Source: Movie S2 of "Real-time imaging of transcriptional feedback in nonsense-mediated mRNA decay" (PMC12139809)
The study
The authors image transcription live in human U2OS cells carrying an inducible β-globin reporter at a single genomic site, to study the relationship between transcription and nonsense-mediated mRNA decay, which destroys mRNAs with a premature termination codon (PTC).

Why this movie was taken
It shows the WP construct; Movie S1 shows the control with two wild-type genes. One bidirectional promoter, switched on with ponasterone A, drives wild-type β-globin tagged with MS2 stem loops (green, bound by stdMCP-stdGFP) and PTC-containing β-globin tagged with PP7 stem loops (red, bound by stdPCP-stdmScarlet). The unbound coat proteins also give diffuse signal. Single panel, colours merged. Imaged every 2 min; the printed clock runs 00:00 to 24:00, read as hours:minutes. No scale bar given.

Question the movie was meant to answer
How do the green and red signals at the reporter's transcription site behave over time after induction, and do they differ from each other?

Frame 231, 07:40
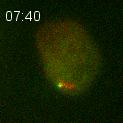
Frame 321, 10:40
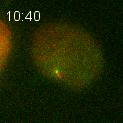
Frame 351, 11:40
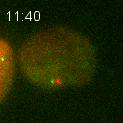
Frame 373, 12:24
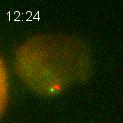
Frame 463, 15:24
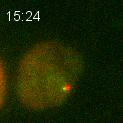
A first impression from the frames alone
When the PCP body stretches, the gene sits at or near one end, as if the PP7 RNA trails away from one arm. Seen: in the elongated examples the MCP-bearing focus caps an end of the PCP rod and PCP does not extend equally on both sides. The forked body at 22:20 is an exception. Inference: freely drifting released RNA need not be polar. One untested model is that polymerases on the PP7 arm run past a poorly used 3' end, so uncleaved RNA decorates a mobile stretch of downstream chromatin. Such a tether would explain the rod, the flexible swinging and the lack of MCP. A body confined in a channel between chromatin domains or in a nuclear speckle could look similar.

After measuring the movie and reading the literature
Faulty gene's RNA trails from one side
In one filmed nucleus, the RNA piling up from a faulty globin gene lies on one side of the gene, which sits near one end when the pile stretches; the source paper already pictures this layout, and the movie cannot say what holds the RNA there.

What cannot be tested comes first: no DNA, speckle or downstream-RNA label exists here, so the cause of the one-sided body is open, and there is one cell per construct.

The reader's observation holds. When the PP7 (PTC) RNA body is elongated, the MS2 focus marking the gene lies beyond the half-way mark toward a tip in 88 of 93 frames. Those frames make six episodes, five of which agree, and one long episode supplies 61 frames, so the effective sample is small. Red is almost absent behind the gene and reaches about ten pixels ahead. The heading lasts about an hour and is lost by four hours. The two colours coincide for 18 hours in the control, which rules out a fixed colour shift. The forked body at 22:20 is an exception, with a few others.

Two results narrow the claim. The gene is off-centre in 43 of 62 compact frames too, so one-sidedness is not special to stretching. And the no-PTC control grows a smaller, steady one-sided red body in its last four hours.

The paper already shows the layout. Fig. 2B marks green at one end and the red tip 2.2 micrometres away, and Fig. S3 repeats it in other cells. The authors read it as a gene stretched by stalled polymerases and list impaired termination as possible. The remaining figures plot intensity, not position. They do not count polarity or test readthrough.

Mechanism is undecided. By the authors' map only the last 1.24 kb of the PP7 arm should be red, with about 5 kb unlit between the arrays. In 93 of 93 elongated frames red starts within four pixels of the gene. An unlit gap appears in 0 frames uncorrected and in 8 after subtracting the largest bleed-through that the dimmest red supports, but in 28 under a harsher subtraction. With unknown pixel size this is tension, not refutation. The reader's readthrough avoids it, but a weak 3' end shared with the control should trail there throughout, and it does not. RNA retained beside the gene fits the changing shapes and the slow chase in Fig. 2F at least as well; retention of defective beta-globin RNA is known.

Verdict: observation confirmed in one cell and already illustrated in the source; readthrough neither supported nor excluded. What is left as new is the counting, the off-centre compact bodies and the late control body. RNA FISH downstream of the PP7 poly(A) site with a flanking DNA label, in WP and late WW cells, would decide.

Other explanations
1. Reader's readthrough past the PP7 3' end, RNA decorating downstream DNA: 20%. For: one-sided, no MS2, swings, contiguous red. Against as worded: a poorly used 3' end should be shared with WW, which stays compact for 18 h; visible loops in PMC10582334 are of genes about 80-180 kb long. It would have to be promoted by the PTC. The late WW body is mildly in favour.
2. Authors' stretched gene with stalled polymerases: 25%. For: end-on layout, slow chase, 2.2 um said to match the construct. Against: Fig. 2D implies red only over 1.24 kb (about 0.42 um naked DNA), with about 5 kb unlit between arrays; red starts near the gene in all 93 frames. Softened: with 0.6 bleed correction 28 of 93 frames do show a gap, pixel size is unknown, and coated RNA has size.
3. Chance projection or drift of unattached RNA: under 5%; one-sidedness and persistence speak against it, though in one cell.
4. Colour shift or channel delay: under 2%; WW early frames and turning heading exclude it.

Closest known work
Nearest: PMC12139809 (opened), the source. Same: stretched red rod with green at one end, pictured and measured. Left as new: counts, persistence, off-centre compact bodies, late WW body, gap test; each from one cell per construct.
PMC8664836 (opened, passages): same type of reporter, equal output from both arms; passages returned say nothing on polarity.
PMC2902512 (opened, passages): splice-defective beta-globin RNA less efficiently cleaved and released at its site in fly cells; fixed-cell FISH, different defect.
PMC10582334 (opened, passages): visible transcription loops attributed to stiffness; far longer genes.
PMC6096578 (opened, passages): live lampbrush loops, polarity from unidirectional transcription; different cell type.
Memory only, not found in two searches: 1990s RNA tracks with the gene near one end.

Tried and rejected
Repeated frames (none). Threshold dependence (stable). Fixed colour shift. Red-to-green bleed (0.15). Polarity only when stretched (no). Rod length tied to green signal (rho 0.03). Rod pointing inward (no; angle to the inward direction has quartiles 87-138 degrees). Absent from WW (no). 'No gap whatever the bleed' (withdrawn: 28 of 93 at 0.6 correction).

